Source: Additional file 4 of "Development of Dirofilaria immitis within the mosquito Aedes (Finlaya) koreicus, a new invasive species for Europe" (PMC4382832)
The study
The authors fed laboratory-reared Aedes koreicus mosquitoes, from a colony started with larvae collected in north-eastern Italy, on blood from a naturally infected dog containing about 3000 microfilariae of the heartworm Dirofilaria immitis per ml. Mosquitoes killed on scheduled days or found dead were dissected in phosphate buffered saline, and head, thorax and abdomen were examined on separate slides for parasite stages.

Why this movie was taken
It is one of several movies of freshly dissected, unfixed material. It shows dissected tissue from a mosquito of the infected-blood group, in a single light-microscope view with no stain or fluorescent marker; the caption identifies the tissue as Malpighian tubules. The text suggests the mosquito was dissected 8 days after the blood meal, but the caption does not confirm this. No clock, scale bar or label is printed, and magnification and frame interval are not stated. The view at the end is shifted and enlarged relative to the start.

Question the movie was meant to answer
Is any parasite visible in the Malpighian tubules, and if so, what does it look like, where is it and does it move?

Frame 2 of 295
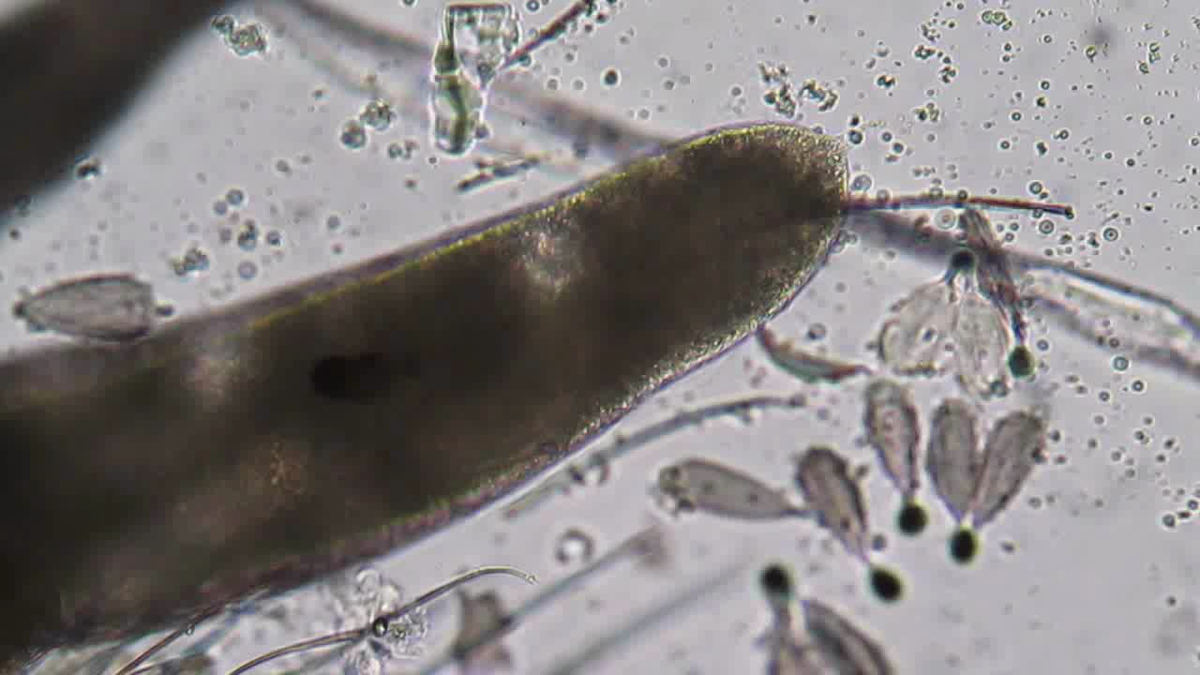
A mosquito's Malpighian tubules are its kidneys: blind-ended tubes in the abdomen that pump ions and water from the hemolymph into a lumen draining to the gut. In mosquitoes generally, large principal cells drive this with proton pumps and store waste as refractile granules, with slimmer stellate cells between them. One tubule lies here with its rounded, closed end free, its wall densely granular and its interior almost opaque. Loose wing or body scales, hairs and droplets around it are spilled by dissection.

*Dirofilaria immitis* exploits this organ. From other work, ingested microfilariae leave the midgut, enter principal cells [PMC9753289], shorten into "sausage" larvae, and molt twice before infective larvae leave for the head. An earlier abstract on this mosquito species reports first-stage larvae from day 3 and third-stage larvae from day 8 [PMC4094323], and a related *Aedes* held all three stages on day 7 [PMC5319011]. If this is day 8, no larval stage can be ruled out in advance. The question is whether living larvae show themselves in this tubule.

At this moment the tubule keeps a smooth, unbroken outline, with no obvious rupture. Paler patches among the granules are probably principal-cell nuclei or granule-poor cytoplasm. A compact dark body sits deeper in the tubule; it could be a melanised parasite, packed waste or overlying debris. I cannot yet identify a larva, and one frame cannot show movement.

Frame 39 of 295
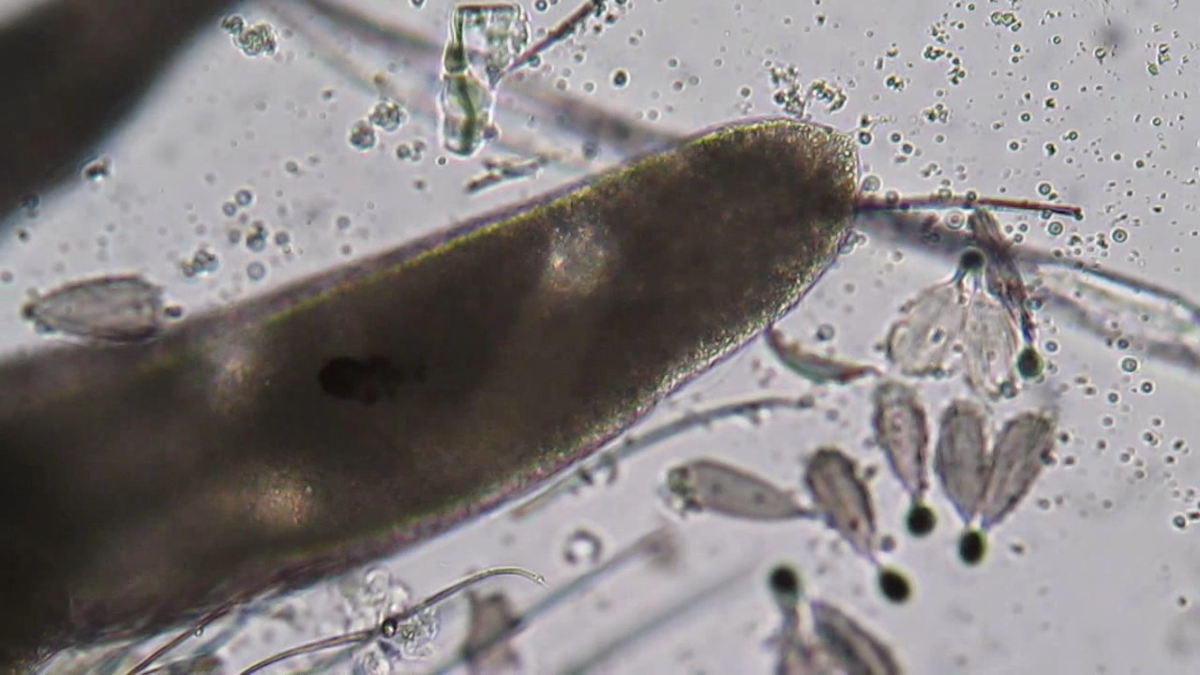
Something inside the tubule is moving while its wall stays put, the first sign here of possible living parasites. The pale granular area near the closed end becomes rounder, shifts toward the tip by more than the slight drift of the whole view, then slips back a little. A faint pale band running from it across the tubule swings from crosswise to oblique, and a second pale area further back moves the other way, toward the wall, and brightens.

Fixed nuclei would not move independently like this, so my earlier reading of these patches now looks unlikely. Probably one or more larvae are bending inside and pushing the waste granules aside, opening and closing translucent windows. The outline does not pinch, which argues against muscular squeezing, but a focus change could explain some of the brightening. No worm outline is visible yet.

The dark body only travels with the field, so it is inert on this timescale.

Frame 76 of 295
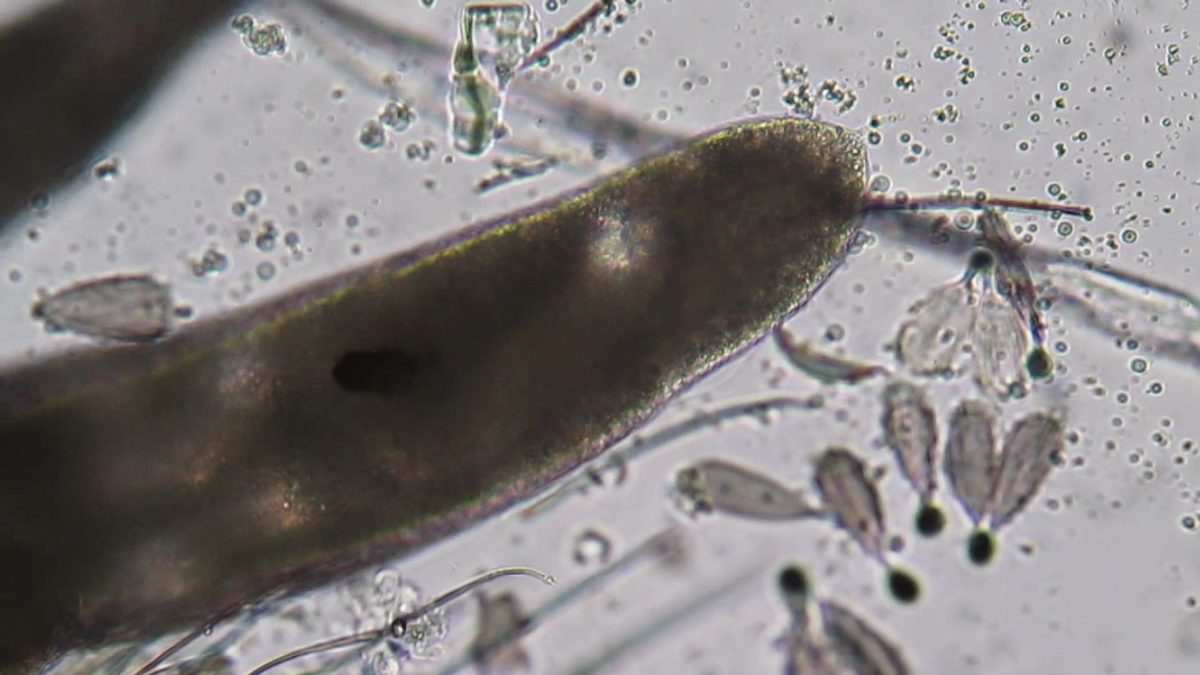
The contents of the tubule keep shifting inside a wall that holds its shape, which strengthens the case for living larvae pushing from within. The pale area near the closed end creeps at first, then moves clearly toward the tip in the last third of the interval, by roughly a fifth of the tubule's width. As it advances, dense material along the nearer wall extends tipward behind it as a tapering tongue. The oblique band fades next to the pale area but persists toward the opposite wall, lying closer to lengthwise. The rear window near that wall dims and breaks into smaller glints.

This uneven, local timing fits a larva bending or sliding beneath the granules better than steady flow or drift of the preparation. The band has nearly parallel sides, as a translucent larva pressed among granules might, but it could equally be a gap between two packed masses. No end is visible, so neither stage nor number can be judged.

I called the dark body inert, but it shifts slightly tipward as the pale area advances, and its lobed outline becomes smoother. It is probably being nudged by the moving contents; granules or focus could explain the change of outline.

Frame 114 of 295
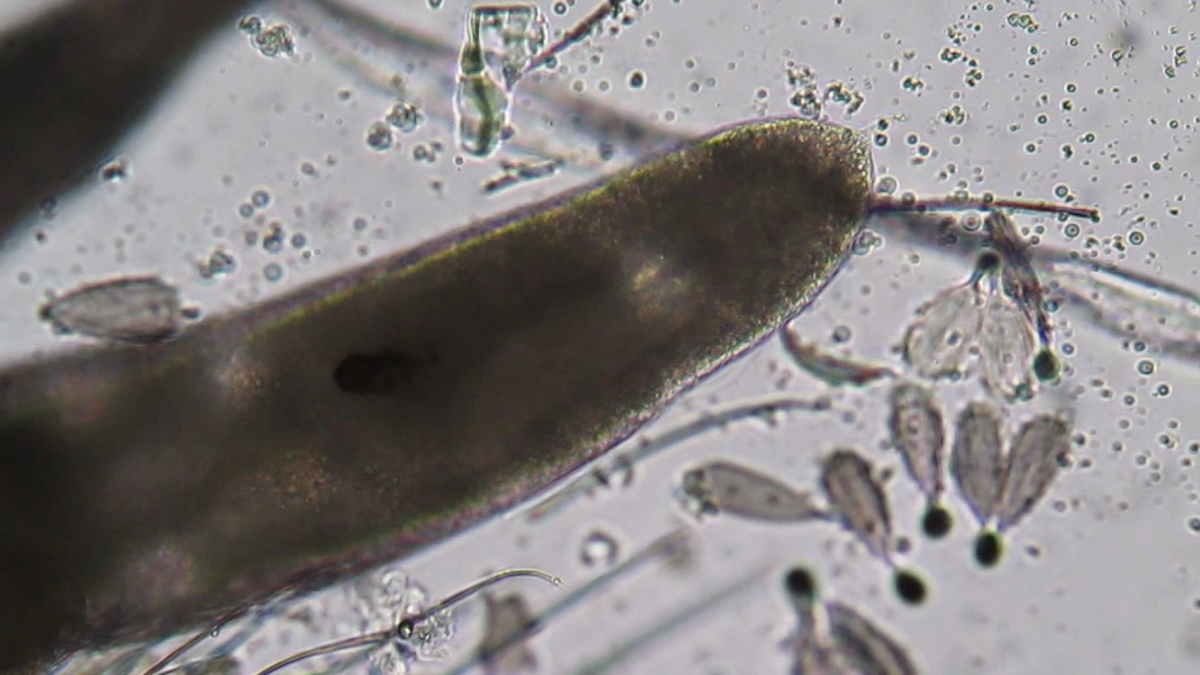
Whatever is stirring the tubule's contents is still active, and it now displaces them across the tubule as well as along it. The pale area near the closed end dims and loosens into granular glints while barely moving, then shifts toward the midline and slightly tipward at the end of the interval, while the wall keeps its shape. Behind it the dense tongue along the nearer wall first draws back, then pushes forward beyond its earlier position and becomes blunter. Between this tongue and a darker margin at the opposite wall, the pale oblique band becomes a broader lengthwise one. A retreat followed by an advance suits larvae bending among the waste granules better than passive settling, though focus may account for some of the dimming.

Further back, the window near the opposite wall fades into a broad speckled patch, as if granules had closed over it. That change is mostly in brightness, so it is weaker evidence of movement.

The dark body dips briefly toward the opposite wall and returns, ending near where it began, and it regains an uneven, tapering edge on its tipward side. Its earlier smoothing was therefore not lasting compaction. No definite worm, with ends and a bending body, is visible, so a larva remains an inference.

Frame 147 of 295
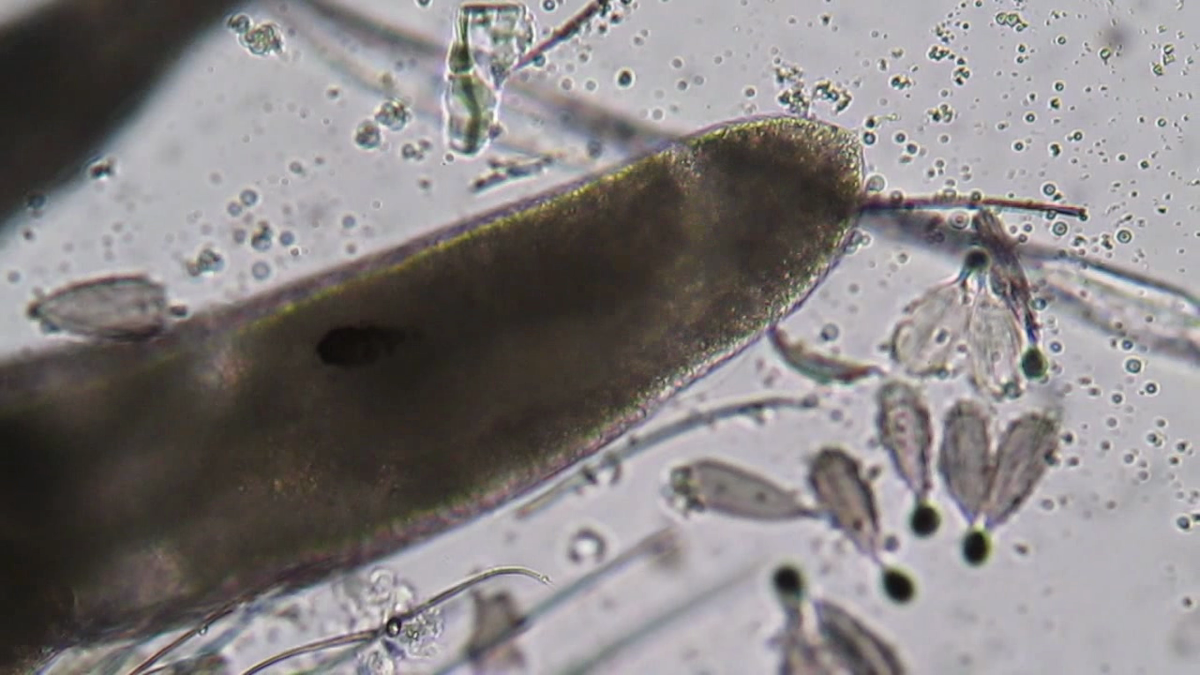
The tubule's contents are now being moved on a larger scale, while the wall holds its outline. Near the closed end, the compact pale area breaks up and is replaced by a curved pale band that bounds the front of a dense, finger-shaped mass behind it. This finger lies against the nearer wall with a rounded tip and nearly parallel sides, about a third of the tubule wide, and it slides tipward by roughly a quarter of the tubule's width. The band ahead of it straightens across the tubule and moves on toward the tip, fading as it goes.

A round-ended body sliding forward is the most worm-like shape so far, and could be a larva seen in silhouette or hidden under granules. It could also be a plug of packed waste pushed from behind: it does not bend, shows no internal structure, and has only one visible end. The paler strip beside it is equally uncertain.

The dark body at the rear of this finger shifts gradually toward the nearer side wall, by about a tenth of the tubule's width. It is probably carried by the moving contents, since it does not clearly bend.

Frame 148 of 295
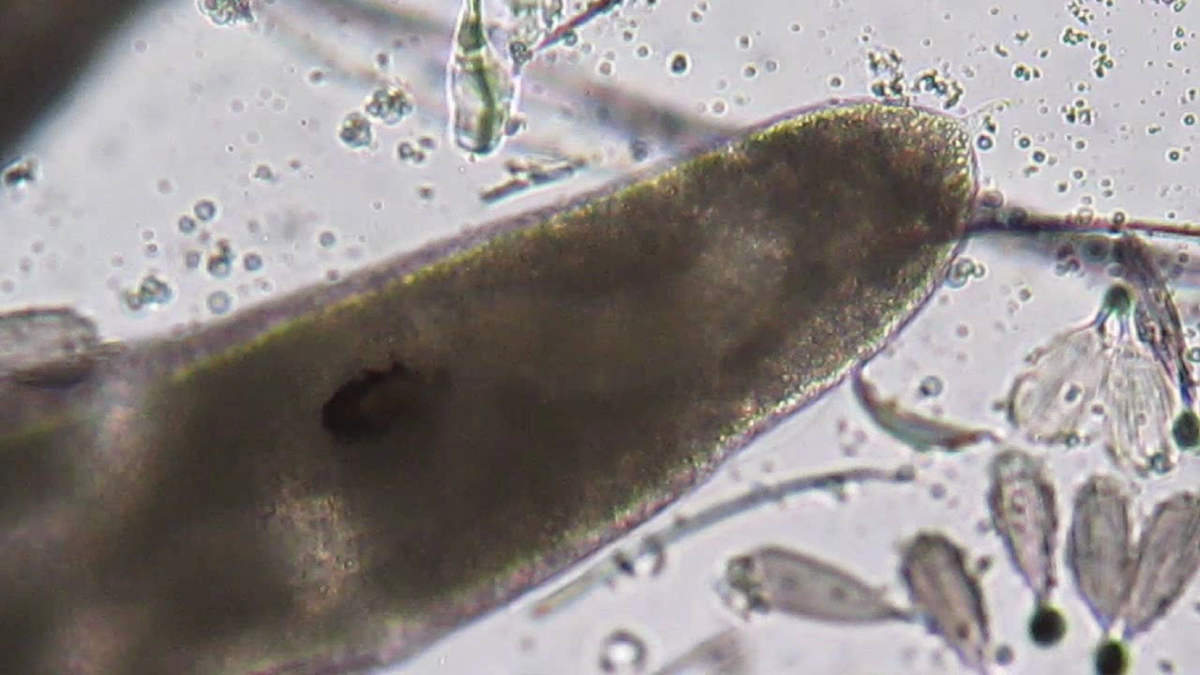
The recording jumps here to a closer, shifted view: the tubule and the loose scales around it enlarge together, so the tubule has not swollen or slid. An unknown time may be missing, so differences across this join cannot be read as speed or as one continuous movement.

The contents have nonetheless been rearranged inside an intact wall. Allowing for the enlargement, the pale band near the closed end is now a broad, rounded patch, and a speckled window has opened behind the dark body, toward the opposite wall. Both fit waste granules still being parted from within, though focus may have changed too.

The dark body lies slightly nearer the tip and now looks hooked, with a translucent notch on its tipward side. It could be a curled or melanised larva, but a dense clump partly covered by granules, or seen at another focus, would look similar. No larval ends or internal structure are distinct, so a worm remains an inference.

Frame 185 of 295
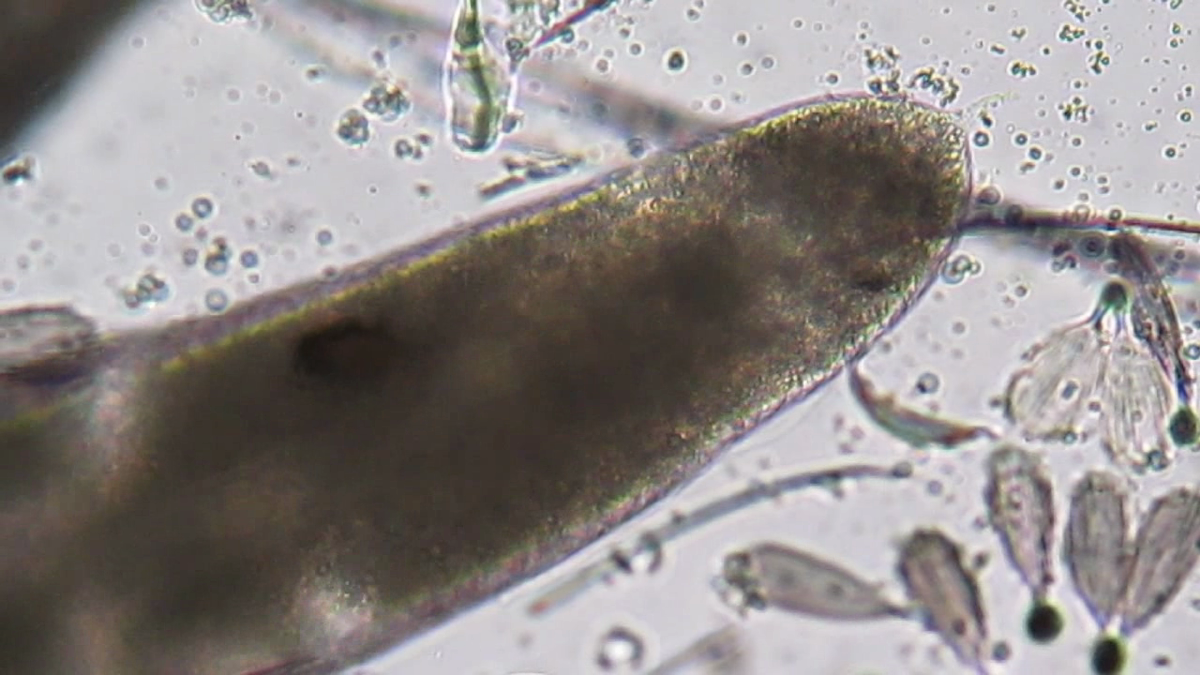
The tubule's contents are still being worked from within: granules part across the whole tubule near the closed end, while the wall stays smooth and unpinched. The pale patch there brightens, slides tipward, then spreads quickly into an oblique band that persists, leaving a dense cap of granules at the tip and a separate dark mass behind it. This fits a larva pushing or bending between two packed masses. Individual granules also become distinct along the nearer wall, probably because the denser contents have drawn away from it, though focus may contribute.

Further back, the speckled window closes and another opens later, closer to the opposite wall. Meanwhile the dark body drifts steadily toward the nearer wall, far beyond the field drift, blurring without bending. These opposite shifts could reflect contents rolling around the tubule's axis, which supports passive carriage of the body. A small dark fleck uncovered near the tip then stays in place, so it is probably waste. No worm outline is visible yet.

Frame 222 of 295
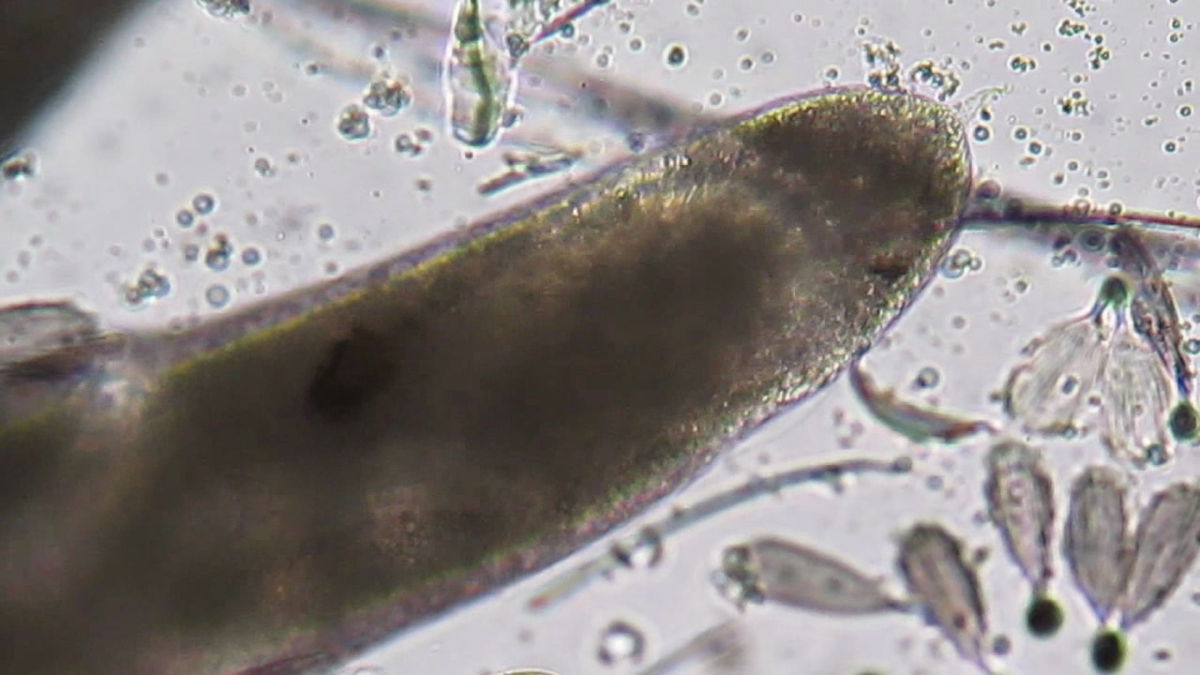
The contents first recoil from the closed end and then surge back toward it, all inside a wall that does not pinch. For most of the interval the pale gap behind the tip cap creeps away from the tip by about a quarter of the tubule's width, while the cap broadens and the gap becomes diffuse. In the last six to eight frames the rear mass rushes tipward, the gap reopens and the cap is squeezed thin, so the whole slow retreat is undone several times faster than it happened. A slow phase followed by a sudden return suits a larva straightening or thrusting, though a pressure pulse from tubule beyond the field could do the same.

The dark body follows the same course: it slips away from the tip with its lobed edge becoming clearer, then moves tipward and away from the nearer wall, tilting from nearly lengthwise to clearly oblique, and blurs. Rolling of the contents around the tubule's axis would not by itself give this timing or tilt, so my earlier rolling idea is at best incomplete. The body shows no clear bending of its own and is probably cargo, perhaps a waste clump or dead larva.

Further back, the bright window beside the opposite wall closes and another opens nearer the midline during the surge. No larval outline is distinct.

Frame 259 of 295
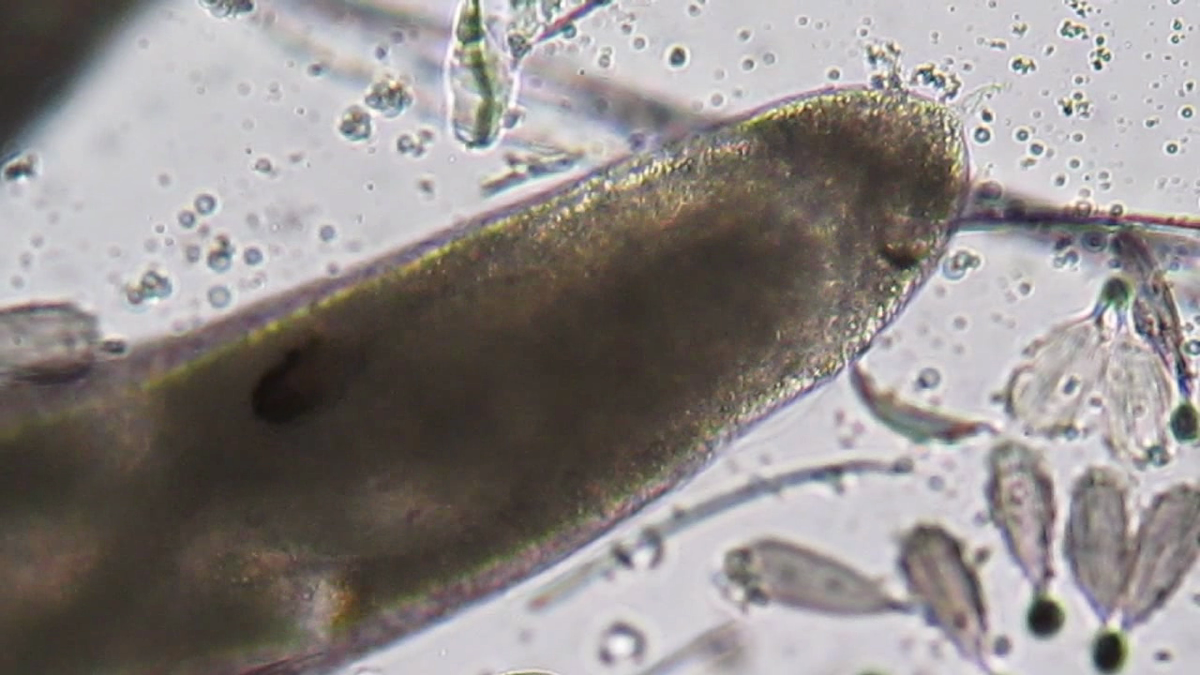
Two parts of the tubule's contents now move in opposite directions while the wall stays unpinched. The tipward surge ends within the first few frames, leaving a thin cap at the tip and a broad gap behind it. The dark body then turns back toward lengthwise and pauses. In the last third of the interval it slides away from the tip by about a fifth of the tubule's width, tilting again as its edge sharpens. The dense material just ahead of it follows only partly, and the front mass near the gap hardly moves, so this is not one plug being drawn back.

During the pause, a pale crescent opens along the tipward and far side of the material around the body, then closes as the slide begins. As it closes, a pale window between the body and the opposite wall travels tipward past the retreating body, and a second bright window opens beside that wall further back and persists. Simple flow along the tubule would not carry neighbouring contents opposite ways; larvae bending through packed waste could, as could contents circulating around an obstruction.

The body again shows the hooked outline with a tipward notch seen after the join, so that shape is probably real rather than a focus accident. It does not visibly flex, so a curled dead or melanised larva and a waste clump both remain possible. No worm outline is distinct.

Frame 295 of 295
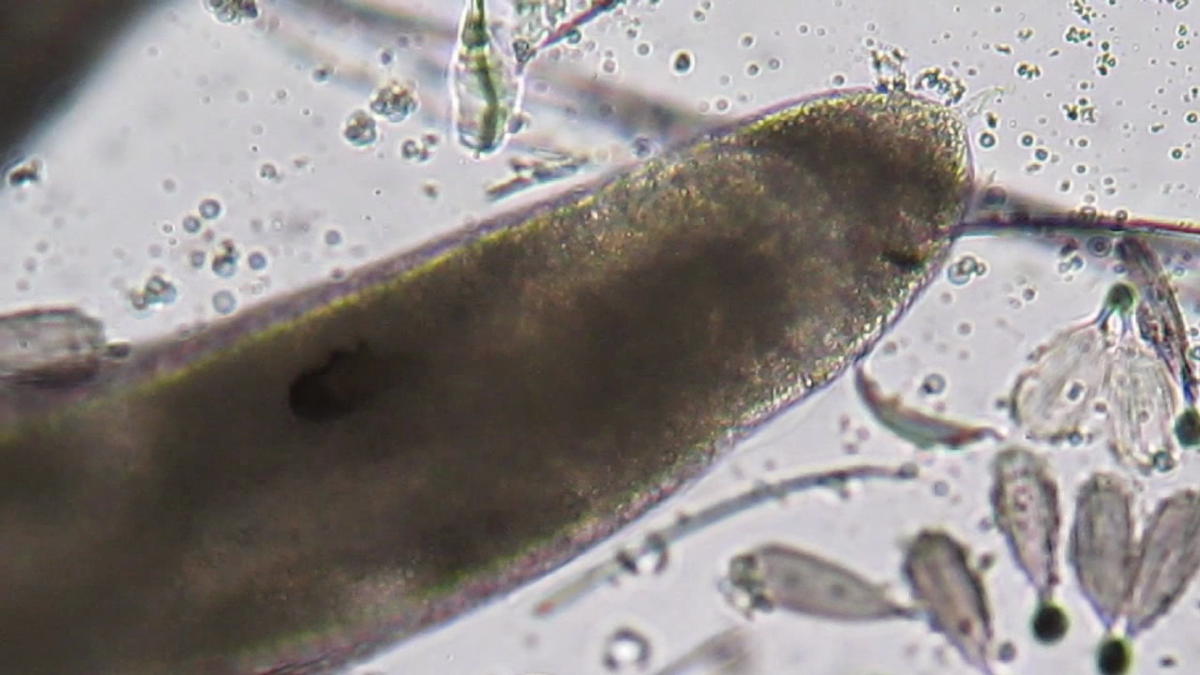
The contents reverse direction inside the tubule, and the two sides keep moving oppositely while the wall stays put. The dark body first slips a little further from the closed end and pauses, while the pale window between it and the opposite wall continues tipward. Near the middle of the interval both turn round: the body moves steadily tipward, keeping its hooked shape, and the window runs back, brightens briefly, then spreads into faint lengthwise streaks. Such an opposed, reversing exchange is hard to get from one-way flow or simple sloshing along the tubule. Larvae bending back and forth through the waste probably would do it, though circulating fluid remains possible. The body still looks like cargo.

The window beside the opposite wall further back dims as granules close over it. Near the tip, the dense cap consolidates and a smooth, thin, curved edge appears between it and the mass behind. This arc spans most of the tubule's width and encloses ordinary granules, so it is more likely the rounded border of that mass than a larva's side.

The movie therefore shows persistent internal movement, best explained by live larvae in an unbroken tubule, but no clear worm outline, number or stage. It cannot show whether they would become infective.

